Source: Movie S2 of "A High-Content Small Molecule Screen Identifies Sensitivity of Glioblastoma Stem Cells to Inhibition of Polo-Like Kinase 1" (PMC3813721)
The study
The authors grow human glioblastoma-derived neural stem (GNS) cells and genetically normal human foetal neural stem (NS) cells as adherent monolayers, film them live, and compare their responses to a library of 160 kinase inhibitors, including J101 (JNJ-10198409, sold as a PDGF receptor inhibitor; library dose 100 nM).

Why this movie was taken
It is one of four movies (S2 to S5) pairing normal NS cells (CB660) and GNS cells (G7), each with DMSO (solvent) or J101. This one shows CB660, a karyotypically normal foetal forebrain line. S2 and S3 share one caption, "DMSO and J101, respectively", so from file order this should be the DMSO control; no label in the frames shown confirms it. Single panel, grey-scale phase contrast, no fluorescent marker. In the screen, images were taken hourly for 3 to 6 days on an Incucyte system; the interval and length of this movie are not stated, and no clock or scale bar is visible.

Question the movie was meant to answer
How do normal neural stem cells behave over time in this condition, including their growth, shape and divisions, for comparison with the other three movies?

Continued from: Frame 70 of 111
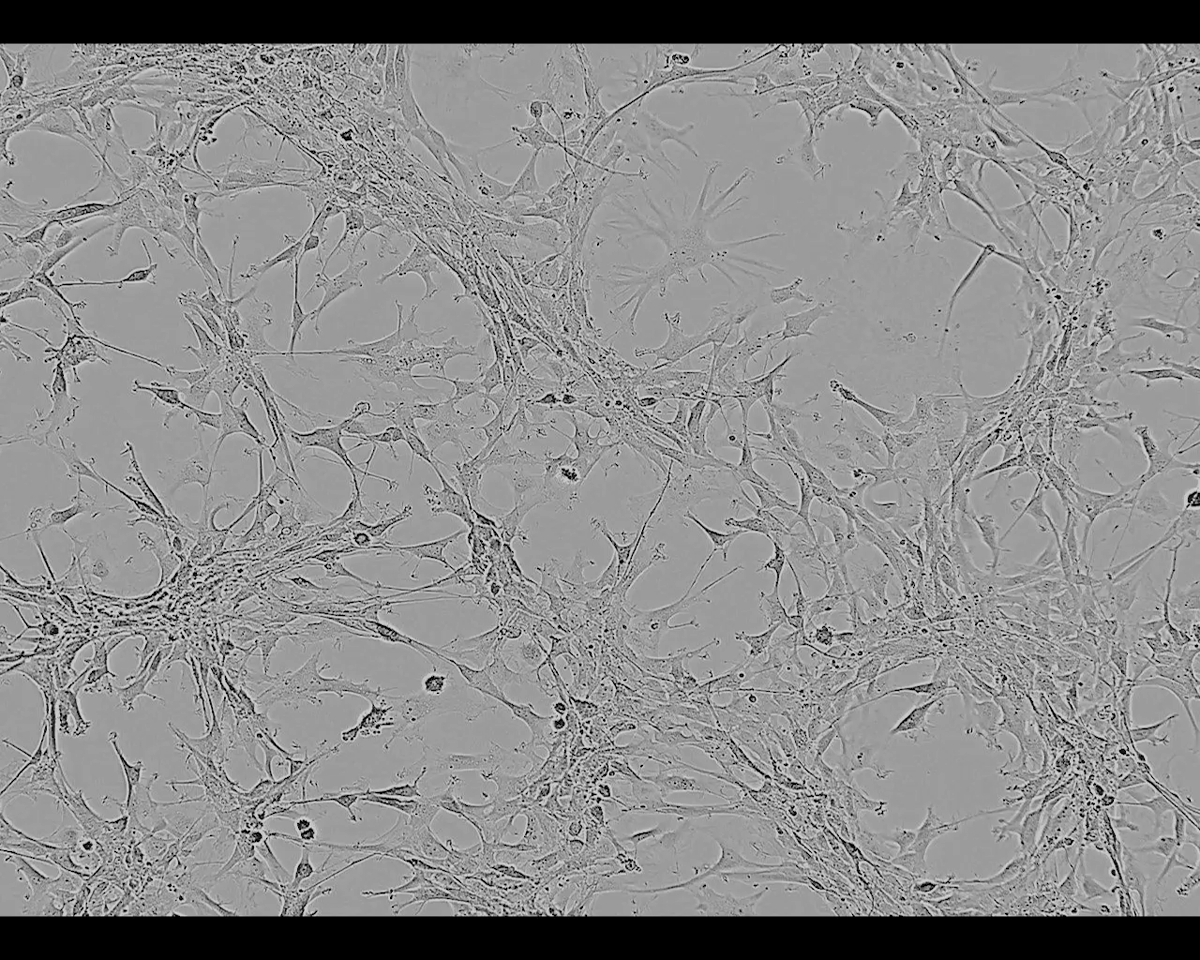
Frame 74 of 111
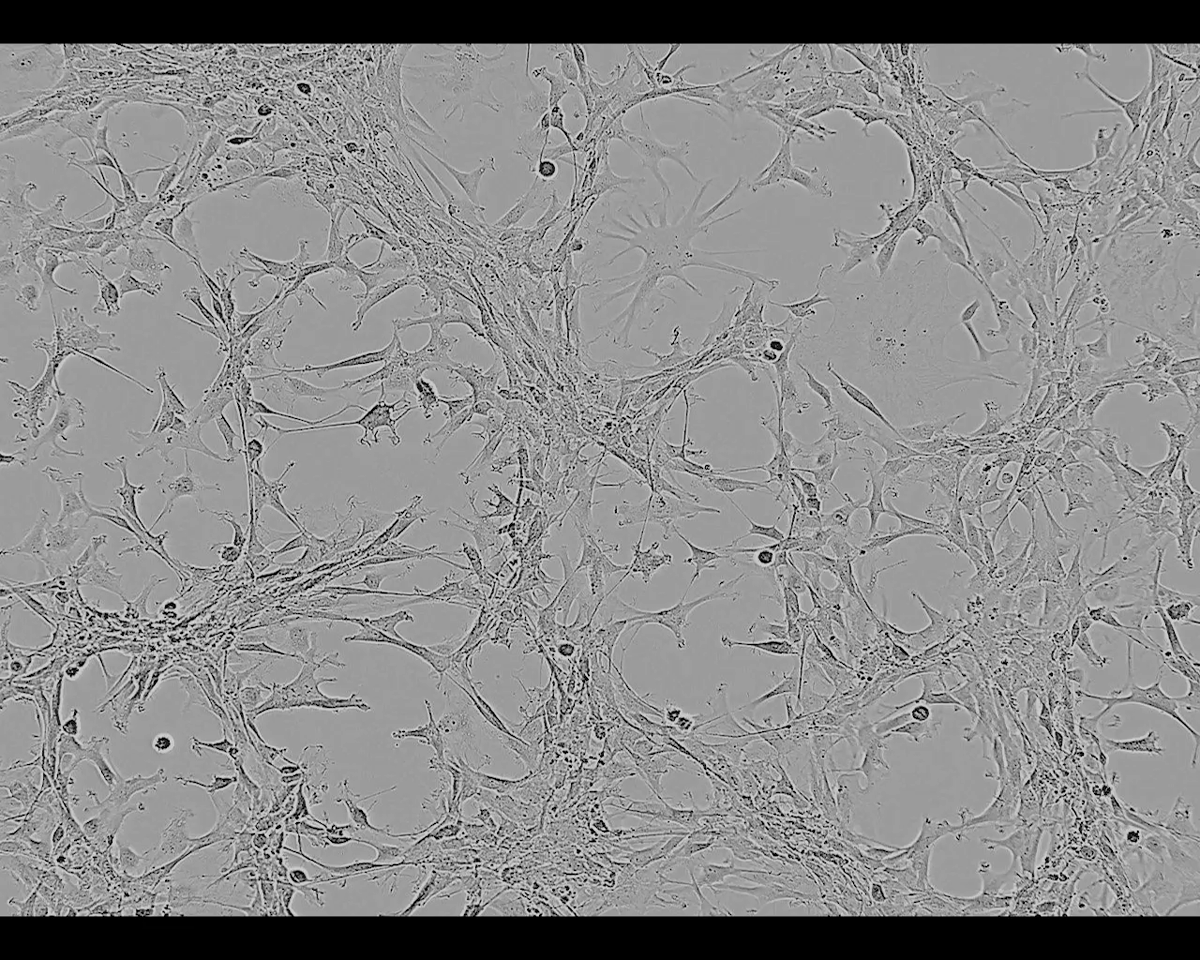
The neural stem cells are still exchanging links in their network, and two neighbours show how quickly they can regain their shape. Below and right of the hub, by position, the round cell of frame 70 flattens into a triangle by frame 72. The ragged cell beside it compacts to an oval, then probably becomes the spindle against the adjacent flat cell at frame 74. If I have matched them correctly, this favours reversible rounding, probably by loosening and rebuilding integrin adhesions, over death.

Loose cells running from the centre toward the right-hand clearing align into a thicker cord, while a straight process links the hub to the strand above it. New bridges therefore form as others fail, so coarsening is not one-way. The second broad, flat cell is visible again in the right-hand clearing, so it had not necessarily left.

Frame 70 pairs are gone by frame 72 and new ones stand elsewhere at frame 74, consistent with continuing division. The central clump also disappears; its fate remains unknown.

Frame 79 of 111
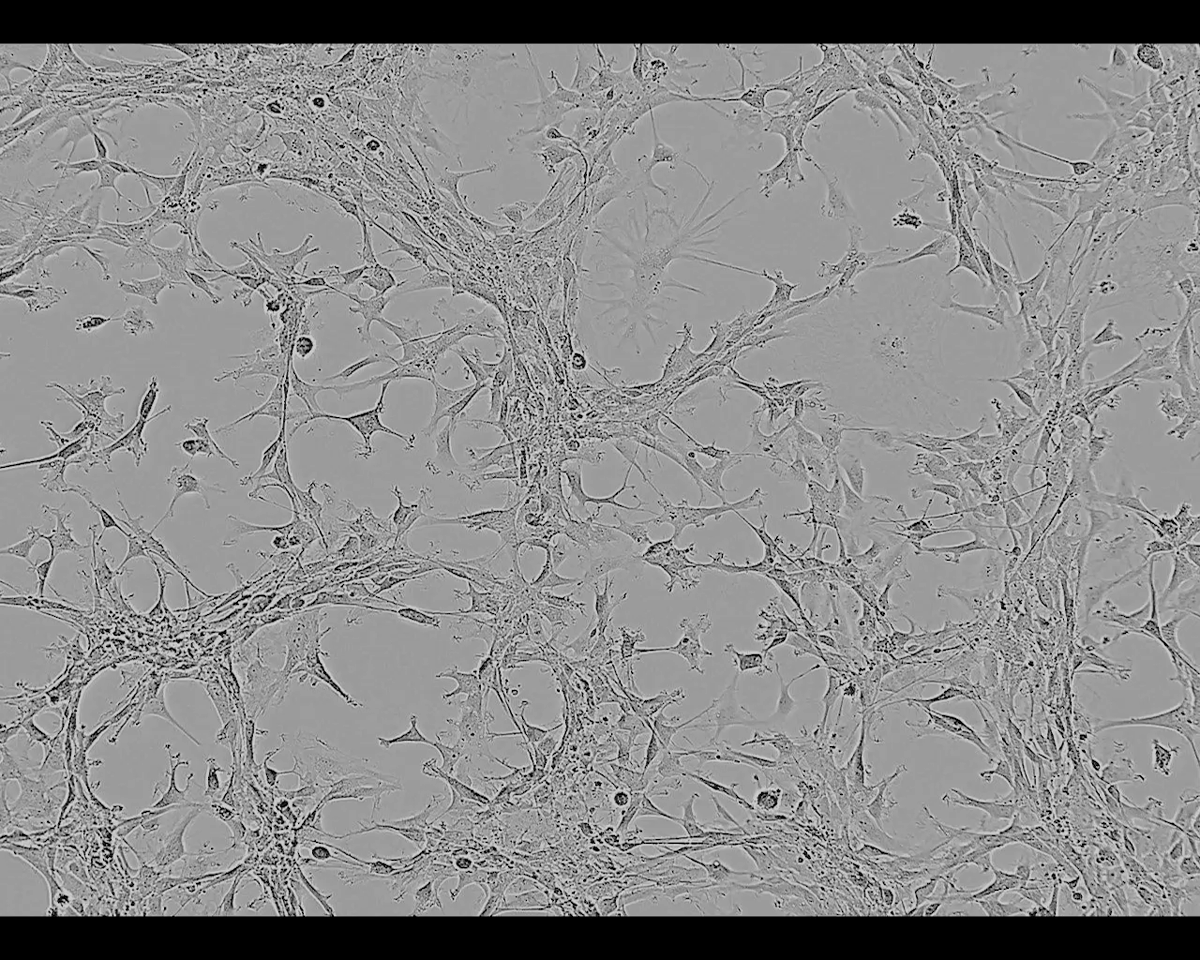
The neural stem cells are dividing within the network while it keeps trading one link for another. Where the straight process meets the hub's cord, a cell that is still partly rounded at frame 74 becomes a dark sphere by frame 76, and a matched pair sits there at frame 79. That order fits mitosis followed by cytokinesis, so cells can apparently divide without the link breaking: the process persists and spread cells line it.

The hub's fanned strands gather into a smoother, arched bundle, probably as contractile cells align along shared tension. The central cord extends between the two broad, flat cells, and a stretched cell nearly joins it to the upper-right strand, whose own side branch has withdrawn. Meanwhile, the band below the second flat cell loosens. The upper-centre flat cell keeps its place but spreads a new fan of processes.

The isolated ragged cell near the hub stays spread and multi-armed, so it is viable. A few grainy, compact cells remain of uncertain fate.

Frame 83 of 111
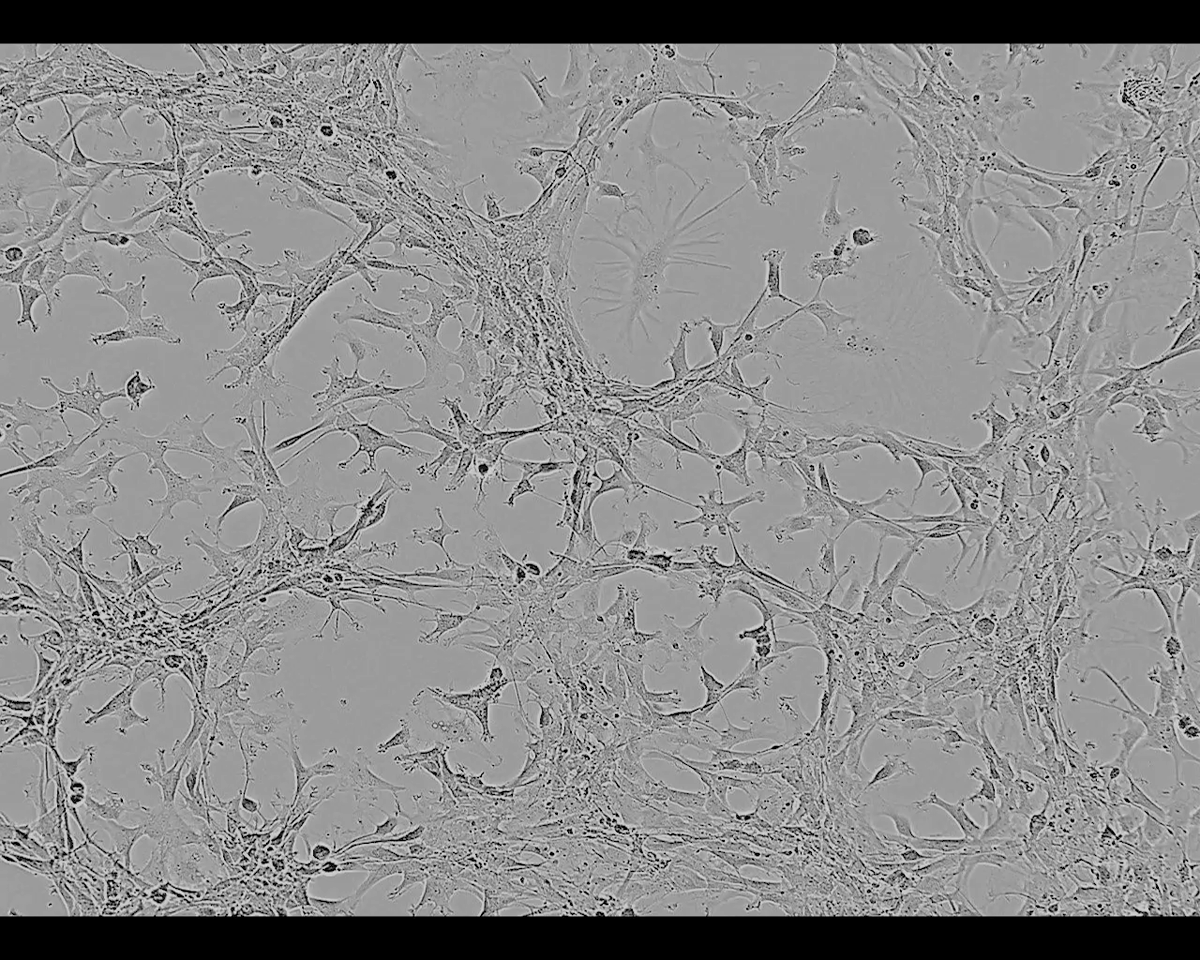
The neural stem cells are rerouting their network's links while continuing to divide. The straight process from hub to upper-left strand is lost as cells gather into a slanting, multicellular cord, and the hub's bundle reaches toward the centre through thin processes that nearly meet a new arc of cells there. The central cord's upper end thins to a few star-shaped cells, so its expected join with the upper-right strand did not form, and that strand flattens and loosens. The band below the second flat cell instead tightens into a smooth arc. Probably, tension moves to new paths as adhesions fail and rebuild.

The matched pair by the hub is gone by frame 81, consistent with respreading, and new pairs appear at frame 83, including one within the hub's bundle. A smooth sphere right of centre at frame 81 is replaced nearby by a dark, lobed cluster, so its fate is unclear. At the upper right edge, a dark round body apparently gives way to a broad, granular cluster, suggesting that one cell fragmented and died.

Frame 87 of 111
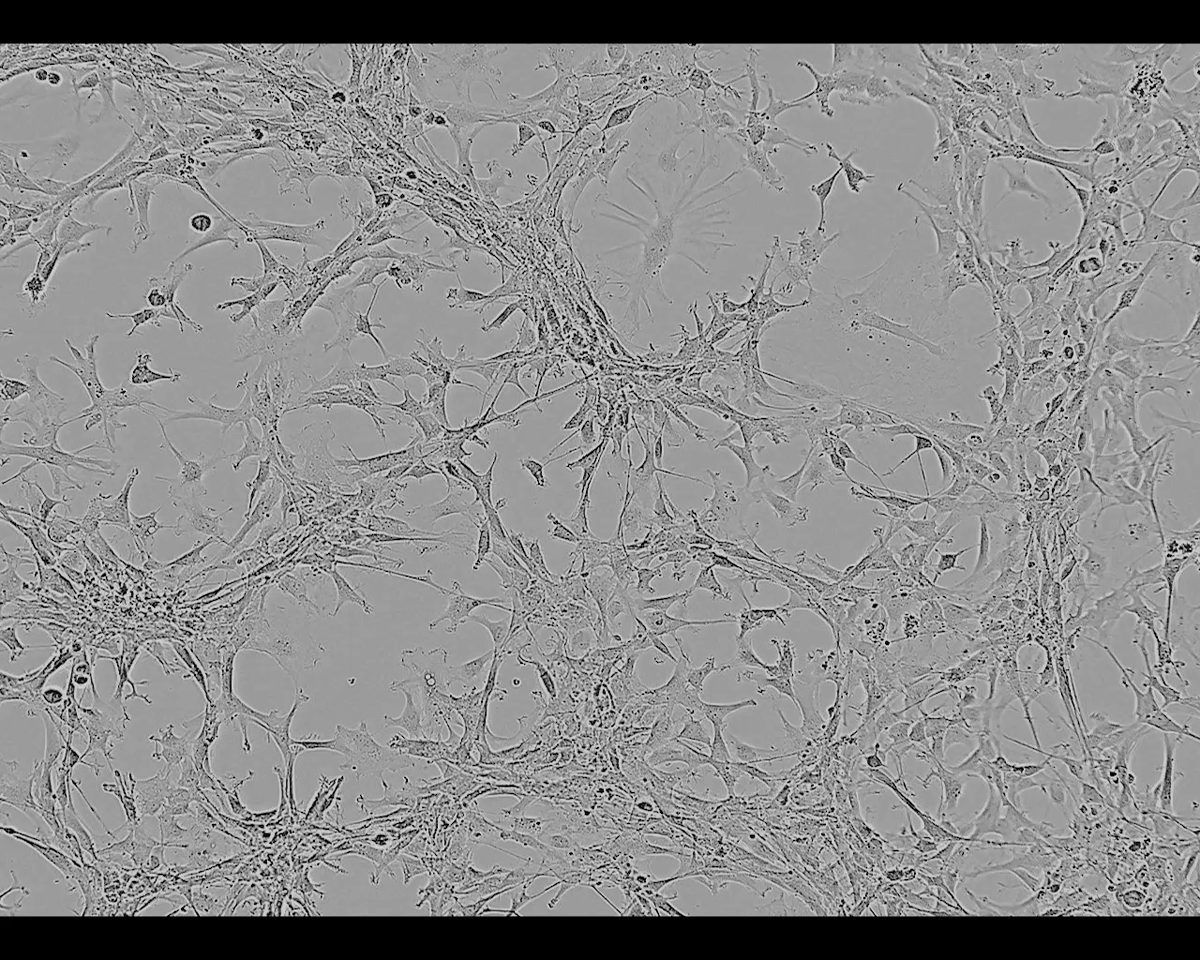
The neural stem cells are gathering tension into a new focus while an older link unravels. The upper-left strand tapers into a tight, aligned bundle beneath the upper-centre flat cell, and by frame 85 cells and thin processes radiate from its lower end, including one long straight one toward the left. Actomyosin pulling on a shared junction would probably produce this pattern. The hub's bundle instead splays and draws back. The arc it was reaching for relaxes into separate, spread cells, which partly bridge the gaps below. Large clearings shrink from about 9% of the field at frame 83 to 7% at frame 87, so spreading cells now reclaim open substrate even as one bundle tightens.

Division probably drives part of that change. Two dark, compact cells on the arc at frame 83 are followed by about four small round ones at frame 85, and by spread cells at frame 87, as expected if two neighbours divided almost together.

The dark, lobed cluster of uncertain fate at frame 83 opens into a many-armed cell, so it probably respread. The granular cluster at the upper right edge never does, which strengthens the case for death there.

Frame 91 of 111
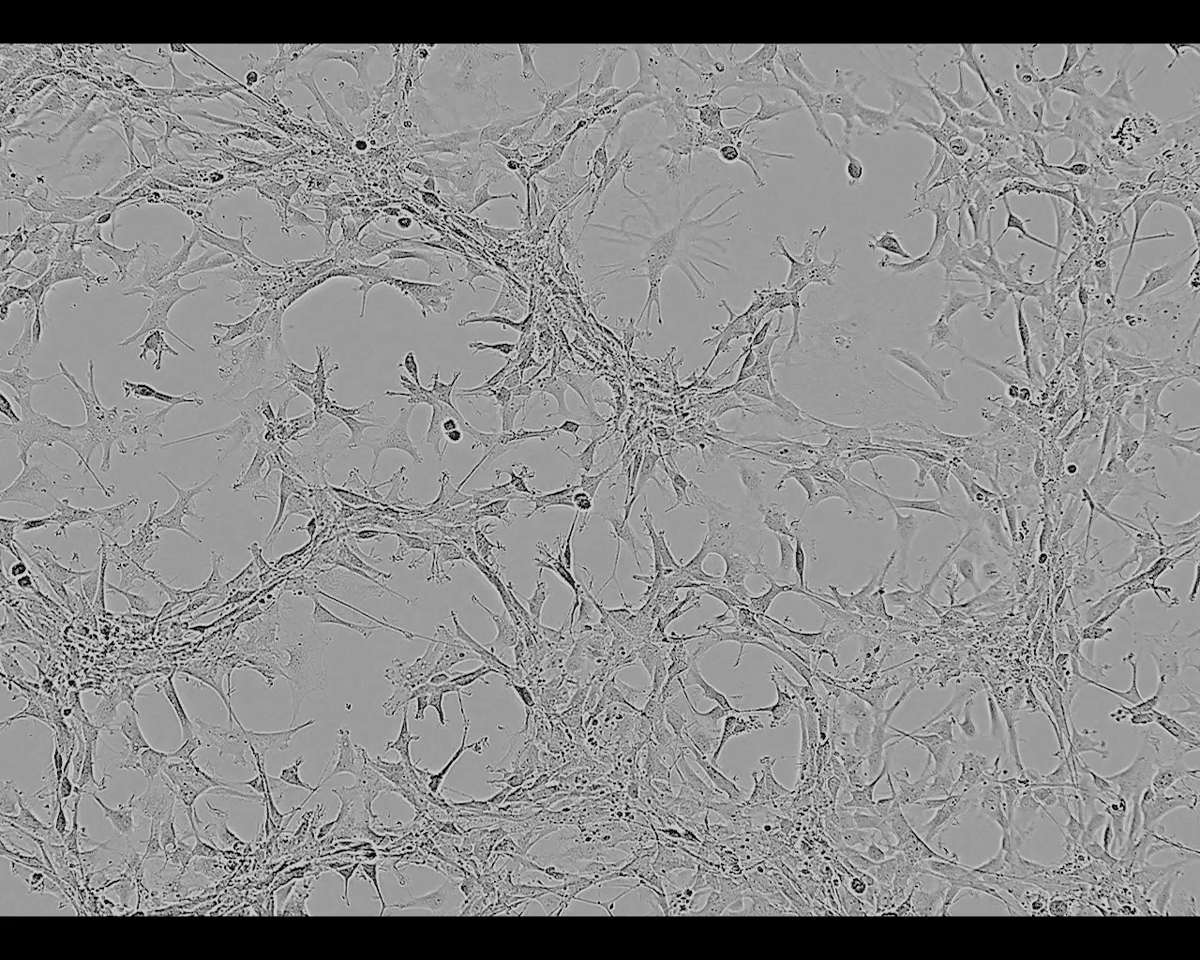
The neural stem cells re-form a link that had just failed. The hub's splayed bundle realigns, and by frame 91 it curves as one cord up to a point just left of the new focus and down into the lower layer, framing a smooth-edged clearing. Cells probably re-establish contacts and align along shared actomyosin tension, so the earlier splaying was a pause rather than a loss of the hub's reach. The focus itself shifts slightly away from the hub and loosens, while a chain of cells extends from it beside the upper-centre flat cell, which keeps its place but extends a stouter process.

In the clearing below the cord, a cluster of dark, rounded bodies at frame 89 is replaced by spread, multi-armed cells at frame 91. Division or reversible rounding both fit; death does not. The pair below the hub is gone by frame 89, and new pairs stand near the hub and between cords at frame 91, so division continues. The upper-right granular cluster stays a clump of dark grains, changing outline without regaining an intact cell shape, which still favours death.

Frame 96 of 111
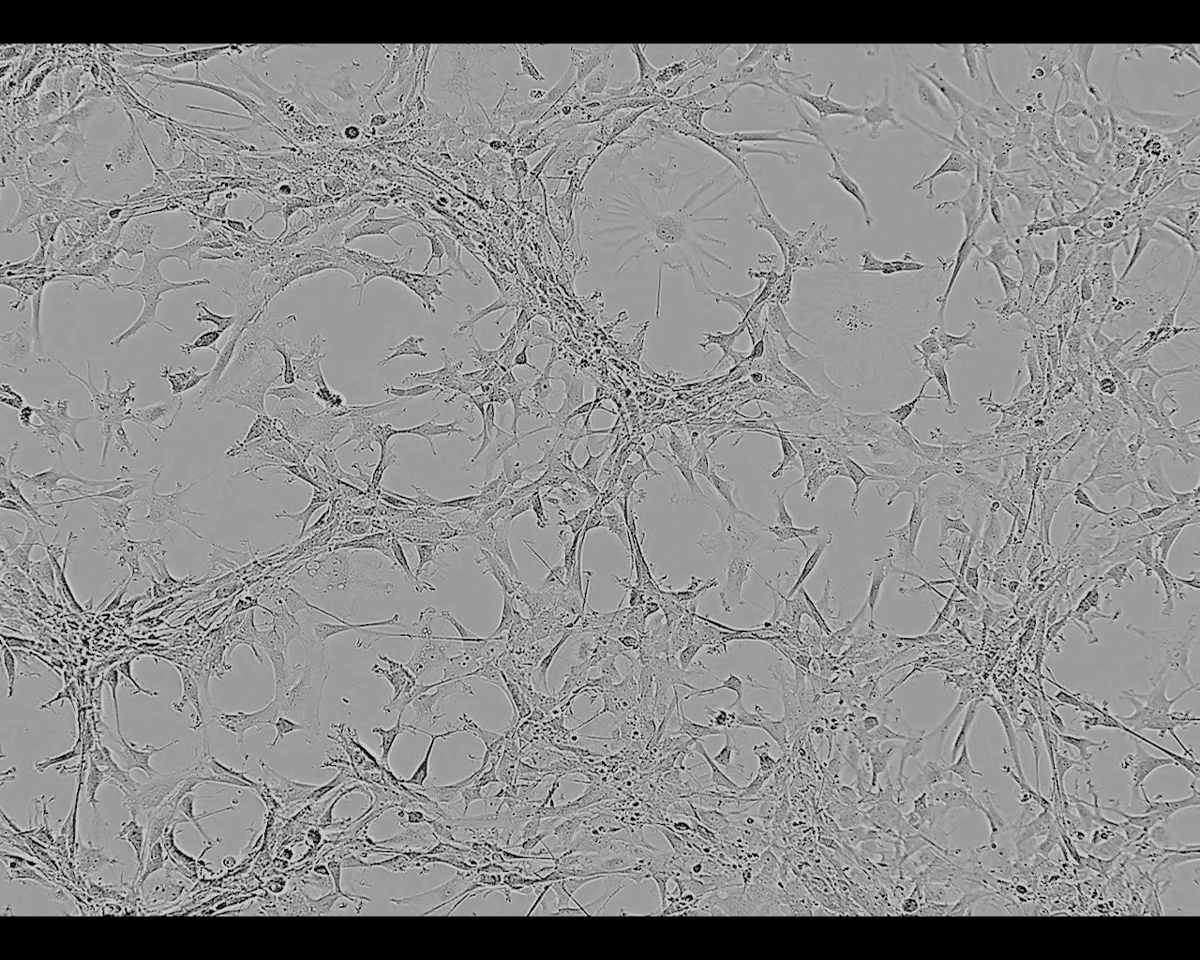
The neural stem cells are adding links between their foci, so the network looks more interconnected than at frame 91. Below the central focus, loosely splayed cells line up by frame 94 into a narrow strand that reaches the lower layer by frame 96. The hub's cord straightens while its downward branch loosens, and the strand beneath the hub narrows into a taut bundle. Contractile cells probably align along whichever paths carry tension, while migrating cells supply them.

Cells also nearly encircle the upper-centre flat cell: those above it stretch a thin process down to the chain from the focus. That flat cell stays anchored, but its stout process gives way to a thin, straight one among the radial spikes.

Right of it, an isolated cell rounds up by frame 94 and a ruffled, two-lobed body lies there at frame 96, probably daughters respreading. The hub pair is gone by frame 94; the pair between cords shrinks, then disappears by frame 96 among spread cells. Division therefore continues, without obvious widespread death.

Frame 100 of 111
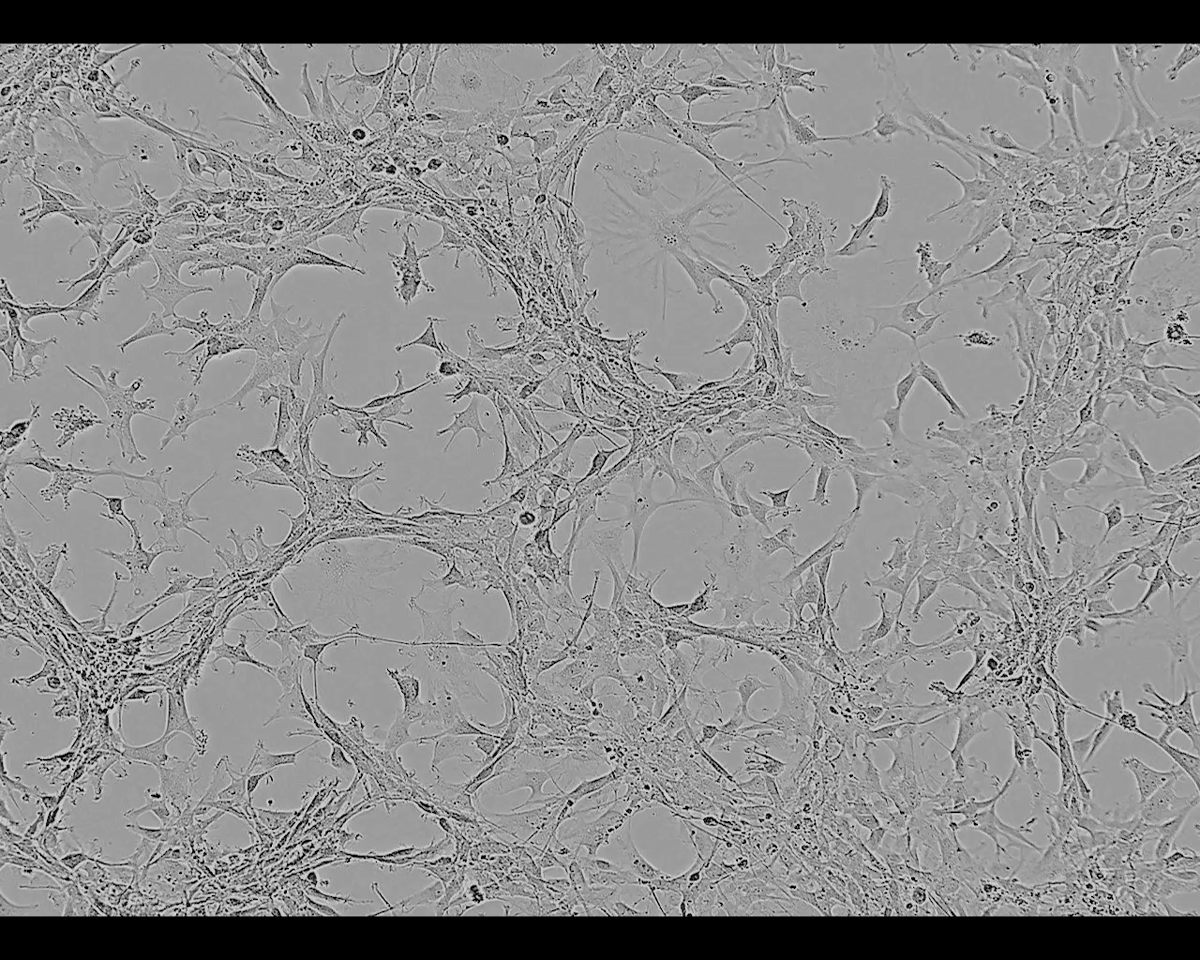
The neural stem cells are again exchanging links, now most strongly below the left hub. The taut strand under it loosens into separate, branched cells, while its upper-left arm thickens and its cord to the right tightens into a smooth arch. Further down, scattered cells align by frame 98 into a diagonal cord that is longer by frame 100. Probably, contractile cells line up wherever neighbours and substrate resist their pull. A faint, broad, flat cell under the arch stays spread as others withdraw, resembling the two anchored cells elsewhere.

The strand below the central focus, formed by frame 96, is already failing, with spread cells in its place. Cells also contact or overlap the upper-centre flat cell.

The two-lobed body of frame 96 gives way at frame 98 to two small cells on either side of its position, still joined by a thin, straight process, so it probably was a dividing cell. Near the right-hand flat cell, a small group of spread cells contracts into compact ovals at frame 98, and two of them are joined spindles at frame 100. No extra cell is evident, so this looks like reversible contraction rather than division. A granular cluster near the left edge could be blebbing or dying. One dark sphere in the upper-left strand persists throughout, unlike most brief roundings, so arrest or death is possible.

